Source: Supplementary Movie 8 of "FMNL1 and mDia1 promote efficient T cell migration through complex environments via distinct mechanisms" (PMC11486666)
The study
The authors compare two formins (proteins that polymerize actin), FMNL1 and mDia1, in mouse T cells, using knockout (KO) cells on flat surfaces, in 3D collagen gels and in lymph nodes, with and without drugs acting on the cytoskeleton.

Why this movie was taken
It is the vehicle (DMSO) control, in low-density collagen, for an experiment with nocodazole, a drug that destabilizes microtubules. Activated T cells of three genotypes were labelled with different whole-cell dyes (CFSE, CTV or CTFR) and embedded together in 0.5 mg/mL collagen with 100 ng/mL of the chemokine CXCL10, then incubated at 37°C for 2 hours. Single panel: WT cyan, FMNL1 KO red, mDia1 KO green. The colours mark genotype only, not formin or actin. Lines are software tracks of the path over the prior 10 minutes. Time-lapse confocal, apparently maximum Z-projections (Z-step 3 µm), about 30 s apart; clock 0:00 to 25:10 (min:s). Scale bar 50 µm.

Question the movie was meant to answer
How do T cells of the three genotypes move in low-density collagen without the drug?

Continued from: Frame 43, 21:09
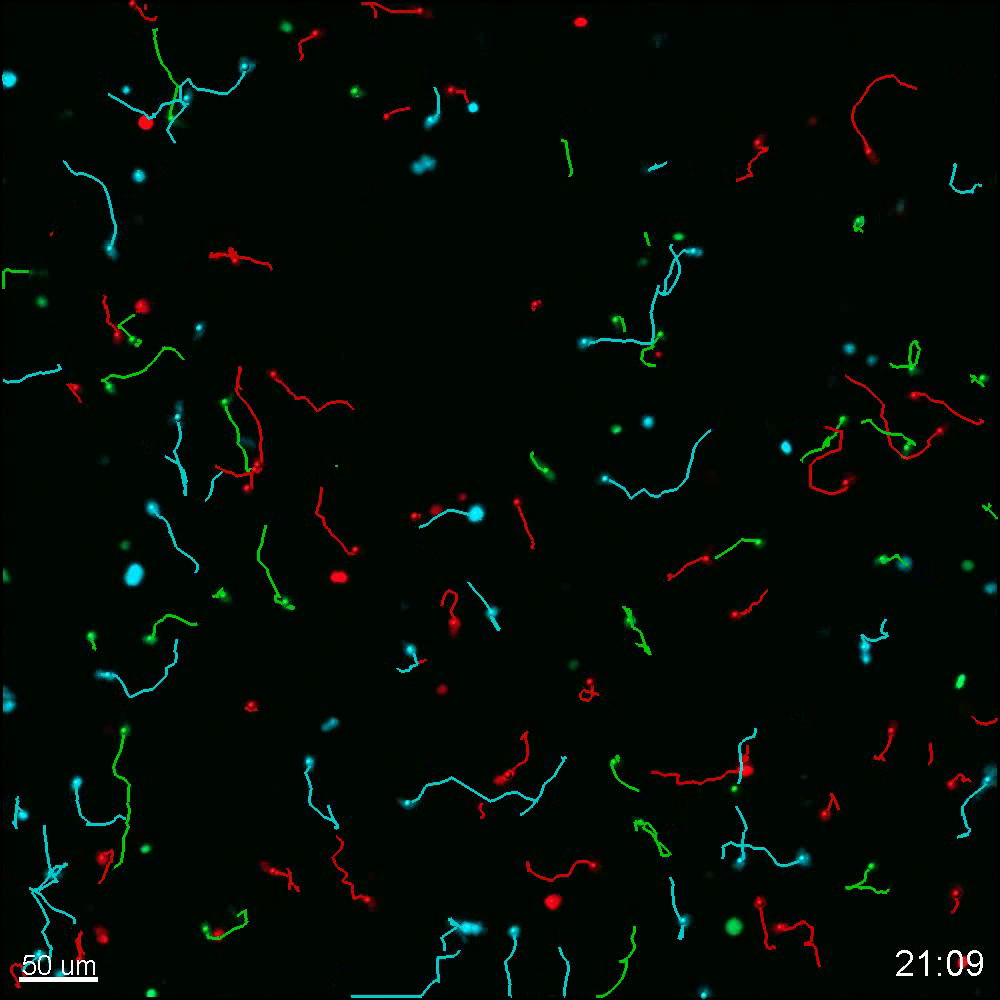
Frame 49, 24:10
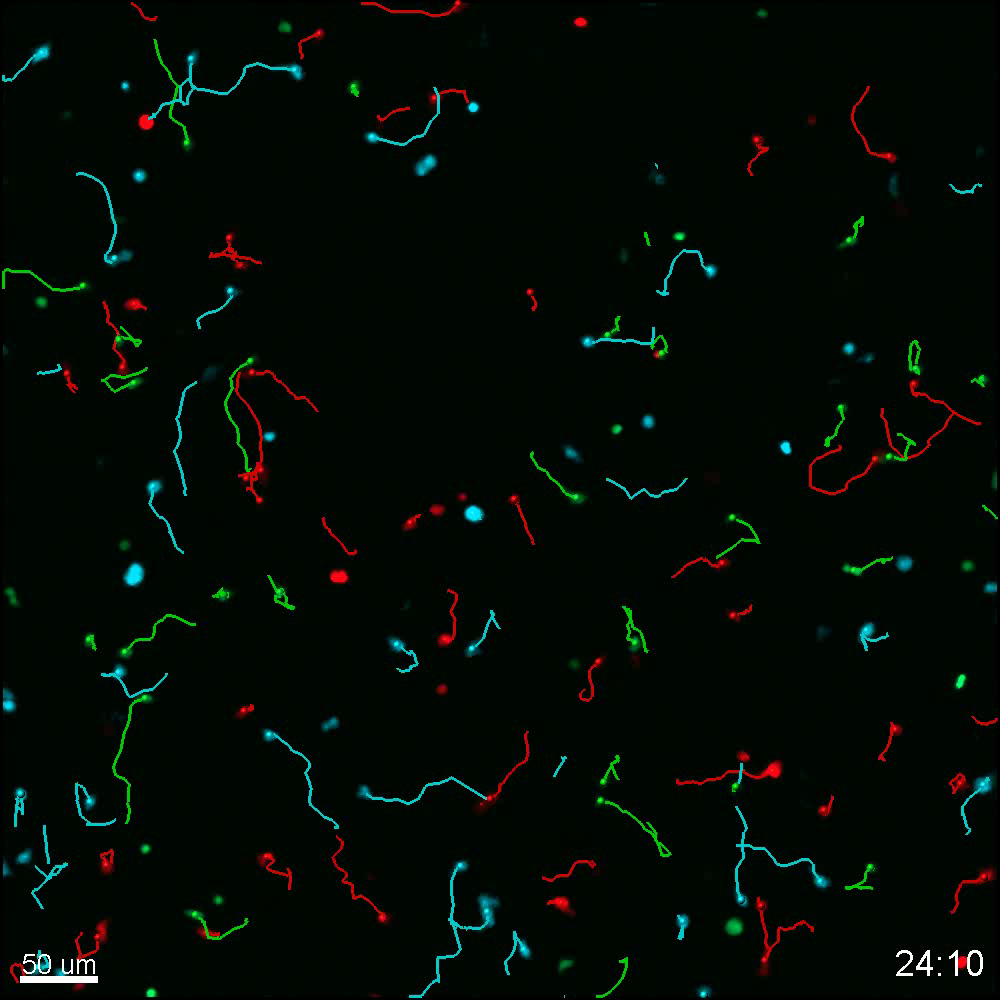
Migration continues near the end of this control, with the best wild-type and mDia1 KO runs at 10 µm/min or more and the best FMNL1 KO runs near 8 µm/min. One wild-type cell curves through about 40 µm, near 14 µm/min. The formerly fast wild-type cell, parked for about seven minutes, restarts near 22:39: it elongates along a new axis and crawls about 20 µm by 24:10. A long stall is therefore reversible, and the cell probably set up a new leading edge. The wild-type cell that ran opposite it earlier stays compact and parked.

One mDia1 KO cell leaves a tangle of turns and advances steadily for nearly 30 µm, while another turns back for about 20 µm. The mDia1 KO cell that had been rounded keeps going for nearly 30 µm. Losing mDia1 therefore does not prevent persistent crawling, and directional switching also occurs in wild type.

The large FMNL1 KO cell separates from an overlapping neighbour, stretches out a tapered rear and moves about 18 µm before compacting, which fits protrusion followed by myosin-driven retraction. Nearby, a rounded FMNL1 KO cell changes shape but hardly advances, perhaps from weak traction or an unstable front. About half the cells of each genotype shift less than 5 µm, so standing still does not mark FMNL1 loss.

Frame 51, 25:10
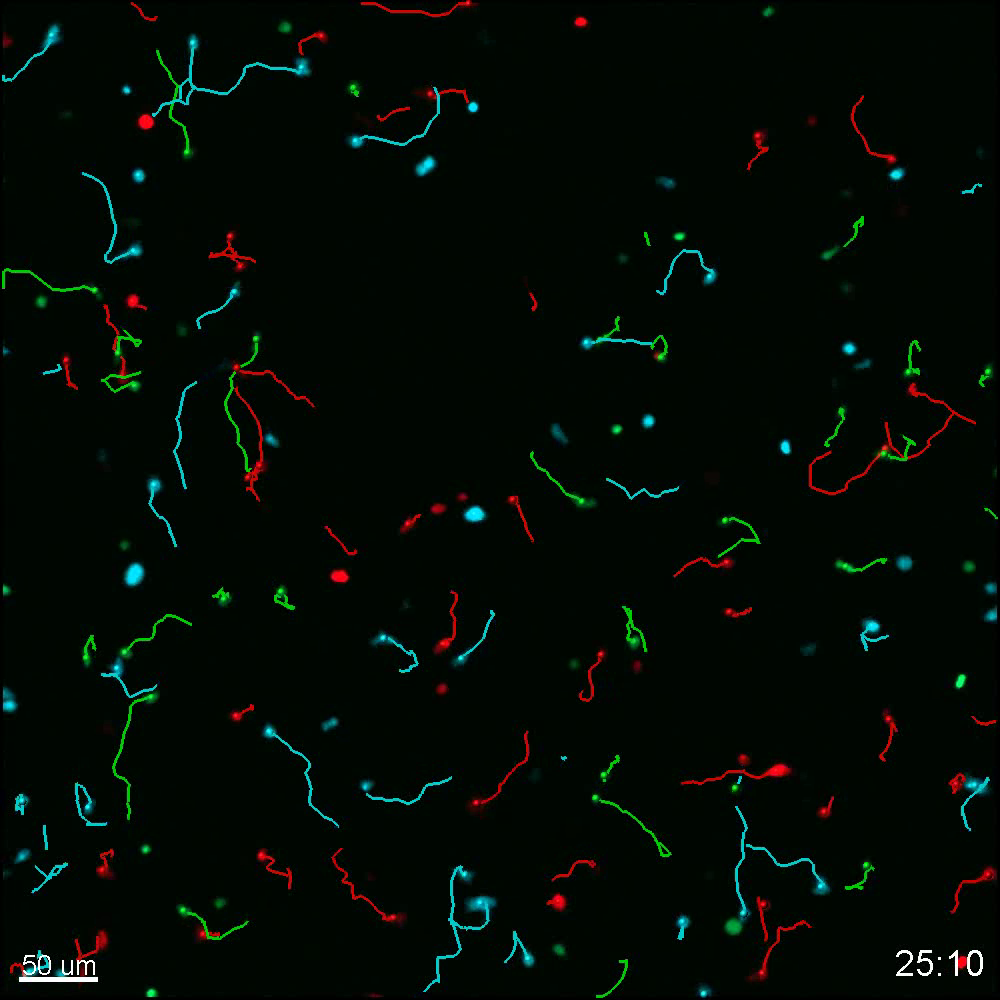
The last minute leaves all three populations migrating, so this control ends without a clear run-down. One mDia1 KO cell adds about 13 µm to its long run. A wild-type cell, having turned sharply, crawls about 13 µm along its new axis, mostly by 24:40, which fits a newly set leading edge. An FMNL1 KO cell crossing near the mDia1 KO runner's path advances about 10 µm. The large FMNL1 KO cell stretches again but gains only a few micrometres, so elongation alone does not ensure progress.

Over 25 minutes, either formin has proved dispensable for polarizing, running, turning and restarting here, probably because other actin nucleators and myosin II suffice where pores are wide. About 70% of each genotype averages above 2 µm/min, but those mobile cells are slower without a formin: about 4.3 µm/min without FMNL1 and 4.6 without mDia1, against 6.6 in wild type. Losing either formin thus goes with slower, shorter runs rather than with more non-movers, in this one gel and dye assignment. In T cells on ICAM-1, nocodazole raises RhoA activity and gives unstable polarity and frequent turning with little loss of speed [PMC2808253]; this baseline shows what that would act upon.

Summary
Activated T cells migrate through this sparse gel by repeatedly building and losing a polarity axis. A cell elongates, runs, turns or stalls, and may then restart. This fits amoeboid crawling, in which actin pushes the front and myosin II retracts the rear, although neither is labelled. At 0:00 each genotype already includes elongated and rounded cells. By 3:31 the longest paths in all three reach about 10 µm/min, and by 7:03 neighbouring cells run in opposite directions, arguing against a shared chemokine gradient. By 13:05 one wild-type cell has restarted while its neighbour runs near 14 µm/min; by 18:07 both are parked, and the neighbour restarts near 22:39. FMNL1 KO cells restart by 18:07, and an mDia1 KO cell that had stayed rounded for 19 minutes elongates around 20:08 and crawls away. Runs, turns and pauses continue to 25:10 without clear run-down. Neither formin is individually required for any of these steps here. Other nucleators, or the remaining formin, probably suffice where pores are wide, and both formins may still lengthen and speed up runs.

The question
The movie answers this largely, for one gel. Wild-type, FMNL1 KO and mDia1 KO cells all polarize, run at 10 µm/min or more at their best, turn, pause and restart without drug. On average, wild-type cells are faster: about 5.0 µm/min, against 3.4 for both mutants. The mobile fraction hardly differs (about 70% of each genotype averages above 2 µm/min). The mobile cells differ: 6.6 µm/min in wild type, 4.3 without FMNL1 and 4.6 without mDia1, with runs above 4 µm/min lasting on average 2.8 minutes in wild type and 1.9 in either mutant. Turning angles while moving are alike. The gap is widest around 13:05-15:36 and small around 3:31-7:03.

The cause is less secure, because each genotype carries one dye. In the untreated sparse gel of Movie 4, with dyes exchanged, wild-type and FMNL1 KO cells are about equally fast and mDia1 KO cells tend to be slowest; in the denser vehicle gel of Movie 6, wild-type cells again lead. A modest mDia1 deficit agrees with slower mDia1 KO T cells in lymph nodes [PMC3832380]. The FMNL1 deficit is less consistent, and FMNL1 is known to matter most where a rigid nucleus must squeeze through small openings [PMC7308091]. Replicate gels with dyes rotated would settle it.

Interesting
1. Some rounded cells of every genotype stay in place from 0:00 to 25:10: of cells followed for nearly the whole movie, 10 of 23 wild-type, 6 of 26 FMNL1 KO and 10 of 28 mDia1 KO stay within 8 µm. They may be dead, weakly activated or lacking traction, and lower average speeds. Yet one mDia1 KO cell waited 19 minutes and then crawled about 44 µm, so long rounding does not prove death. Confidence is high for the immobility, low for the cause, and fast cells that leave view are under-counted. Test with a viability dye and CXCR3 staining.

2. Cells sometimes reuse routes. By 21:09 an FMNL1 KO and an mDia1 KO cell have nearly parallel paths through the same patch, and some wild-type cells backtrack along their own. Fibres may form preferred corridors, or cells may open channels. Confidence is moderate for the overlap, low for the cause, since projection can superimpose depths. Test by imaging collagen in 3D and comparing route reuse with randomized tracks.

3. Elongation can uncouple from progress: an FMNL1 KO cell stretches around 9:03-9:34 and rounds again after gaining about 8 µm, and the large FMNL1 KO cell stretches near 25:10 but gains only a few micrometres. The front may slip, or the rear may not release. Confidence is low, from few cells. Test with LifeAct and myosin reporters plus fibre-displacement tracking in all genotypes.

